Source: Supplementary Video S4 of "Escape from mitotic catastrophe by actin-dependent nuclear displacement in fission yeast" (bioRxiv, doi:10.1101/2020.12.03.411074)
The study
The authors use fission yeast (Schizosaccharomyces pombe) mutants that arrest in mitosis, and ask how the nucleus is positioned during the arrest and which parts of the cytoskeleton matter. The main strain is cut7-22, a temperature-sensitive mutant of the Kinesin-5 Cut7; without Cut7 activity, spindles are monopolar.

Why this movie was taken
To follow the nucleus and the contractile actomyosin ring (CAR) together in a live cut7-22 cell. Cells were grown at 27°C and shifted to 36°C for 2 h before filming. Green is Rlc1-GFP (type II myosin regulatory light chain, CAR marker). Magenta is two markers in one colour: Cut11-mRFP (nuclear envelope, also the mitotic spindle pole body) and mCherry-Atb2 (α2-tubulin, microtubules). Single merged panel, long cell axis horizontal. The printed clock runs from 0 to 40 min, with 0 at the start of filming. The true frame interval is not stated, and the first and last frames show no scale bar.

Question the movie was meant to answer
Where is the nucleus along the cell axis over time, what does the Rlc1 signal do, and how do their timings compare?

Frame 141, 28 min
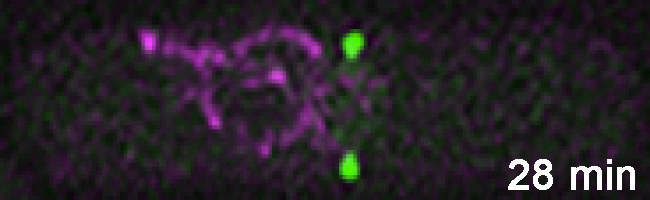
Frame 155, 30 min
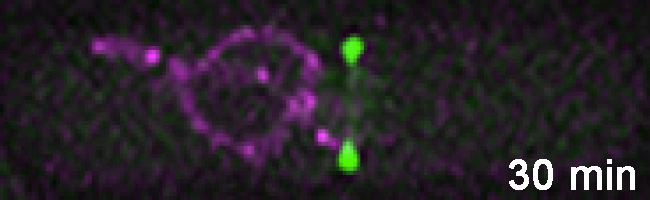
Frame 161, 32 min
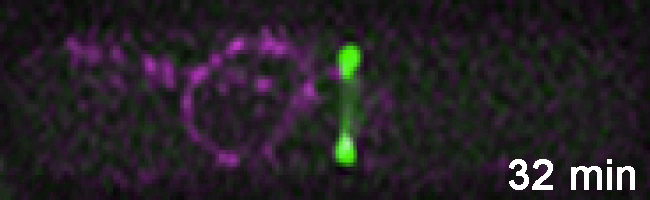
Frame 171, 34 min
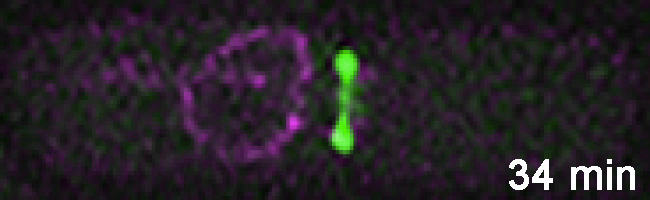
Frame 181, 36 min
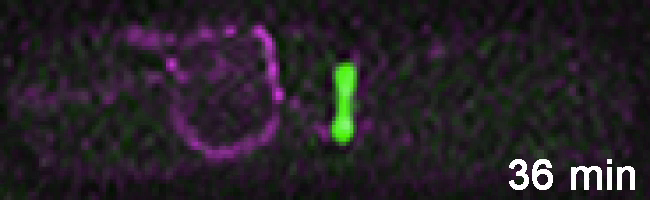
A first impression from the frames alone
The nucleus advances in two mechanically different ways: leading edge first at 28-30 min, trailing edge first at 34-36 min. From 28 to 30 min the leading envelope advances several times more than the trailing one, so the nucleus lengthens, while the cell-end protrusion elongates and the nucleus tapers into its base. After a near-standstill, the order reverses at 34-36 min: the trailing envelope moves about twice as far as the leading one, the nucleus shortens, and its ring-facing side becomes a nearly straight face parallel to the ring across a visible gap. Inference: the first episode looks like pulling or drawing out from the cell-end side, the second like a push or pressure from the division-site side (displaced cytoplasm, unlabelled actin, new septum or microtubules). A single-cause model would miss this. It also tempers the summary's view that the protrusion has no role, because the leading-edge-first episode coincides with protrusion growth. A bundle pushing from inside would give the same taper without pulling the nucleus.

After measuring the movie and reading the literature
Nucleus moves in two steps; two mechanisms unproven
In one dividing yeast cell that cannot build a normal spindle, the nucleus slides away from the closing division ring in two short steps, but the front edge does not clearly lead the first step, and although the rear edge does move more in the second, one flat view cannot show whether anything pulled or pushed.

The deciding tests could not be run: there is one cell, one projected view, and envelope and tubulin share a colour. What follows is about motion seen, not force.

Fission yeast cells without working Kinesin-5 stall in mitosis, and the nucleus slides toward one cell end while the division ring assembles and closes. The first reader proposed two mechanically different steps: front first at 28-30 min, rear first at 34-36 min.

The two steps exist. The movie holds about one image per minute, so each episode rests on three images. Front and rear move 21 and 10 pixels in the first window, 14 and 28 in the second. Averaged over the middle of each face, this shrinks to 17 versus 11 and 17 versus 24.

The first contrast is fragile. The step starts a minute earlier; over 27-31 min both edges travel about 30 pixels. Of 15 windows, 10 favour the front by extreme edge but only 5 by the face average. Length changes as large occur in about a quarter of all two-minute windows. Against my reading, most of the 28-30 lengthening is not rotation, though the cone at the protrusion base inflates it.

The second contrast is firmer: 10 of 10 overlapping windows favour the rear, and the shortening is the largest late one. The outline's long axis also turns from about 50 to 88 degrees, which alone would predict the shortening; turning, rounding and compression cannot be separated. The face toward the ring is nearly parallel to it at 36-37 min, across about 2 micrometres.

In this cell the ring closes steadily while the nucleus steps, stalls and slips back slightly. Lines that may be mitotic-exit microtubules appear at about 35-39 min, clearest after the step.

Other movies do not settle it. Two were tracked, with weaker outlines. In S2, 3 of 5 windows favour the front and the last favours the rear, loosely resembling the claim, but the rear stays attached to the ring. In S10 asymmetry is near zero in 3 windows.

The paper already proposes two successive forces and plots centre positions with visible pauses. I saw no edge analysis. By eye, its Figure 1D 28-min panel repeats the 24-min image.

Conclusion: two bouts are seen. Front-first is mostly window choice and outline shape. A rear bias in the second bout is seen in this cell; its cause is untested. Pull followed by push is not supported.

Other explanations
Likelihoods overlap because several can act together; no cause was tested.
1. Rear pushed or compressed in the second bout by cytoplasm, actin or new septum (about 35%). For: 10 of 10 windows rear-biased; straight, ring-parallel face. Against: the ring is 1-2 µm away and closes steadily while the nucleus stalls at 31-34 and slips back slightly later, so closure rate alone does not set speed in this cell.
2. Mitotic-exit microtubules pushing in the second bout (about 15%). For: magenta lines toward the left end at 35-36 and between nucleus and ring at 36-39. Against: the clearest ring-side line is at 37-38, after the step; the left-hand signal may be protrusion remains; tubulin and envelope share a colour; my threshold test was insensitive.
3. Protrusion pulling the nucleus in the first bout (about 12%). For: coincides in time; taper; lengthening at 28-30. Against: near-equal edges over 27-31; an internal bundle gives the same taper; in S10 a right-hand protrusion persists at 9-30 min while the nucleus sits to the left.
4. Release of a ring-side attachment at 26-28 min (about 20%, untested). For: a spike reaches the ring plane at 26 min. Against: beads still link nucleus and ring at 29-30.
5. Focus or out-of-plane turning as contributor (about 35%). Apparent area rises 98 to 112 then falls to 103 (hundreds px) over 28-32 min. No projection details found.
6. Drift: ring x moves about -7 px over 28-36 min, mostly outside the two windows; does not create the contrast.

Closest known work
Nearest: PMC7814194 (opened in passages; published source paper). Same movie; actin cables first, ring constriction second, origin of force imbalance unresolved. Left as new: only the per-edge description of this 1 cell, of which the rear bias at 34-36 min survives.
PMC8015250 (opened in passages): microtubule-independent, actin-cable- and ER-contact-dependent nuclear movement toward growing tips. Differs: cell state, no ring.
PMC1993828 (opened in passages): microtubule bundles draw the envelope into lemon shapes and tethers. Same: taper into a protrusion. Differs: shape model, not displacement.
PMC2953530 (opened in passages): actin-dependent membrane ruffling and nuclear fission without microtubules. Differs: MBC-treated cells.
PMC10047812 (abstract only): post-anaphase microtubules assemble in the ring plane; a lead for rival 2.

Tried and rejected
A first segmentation followed the bright spindle in frames 7, 16-21, 24 and 25; repeated with a larger minimum radius. Drift as the cause rejected (small, mostly wrong times). Repeated frames as the cause rejected: each minute used is a distinct image. Intranuclear dot peak moved -15 px (28-30) and -37 px (34-36), the latter more than either edge; by then it fades to near noise, so not relied on. The ring-side microtubule threshold test read zero at 37 min where a line is visible, so it counts as no evidence. Not done: tracking S3, S8, S9.

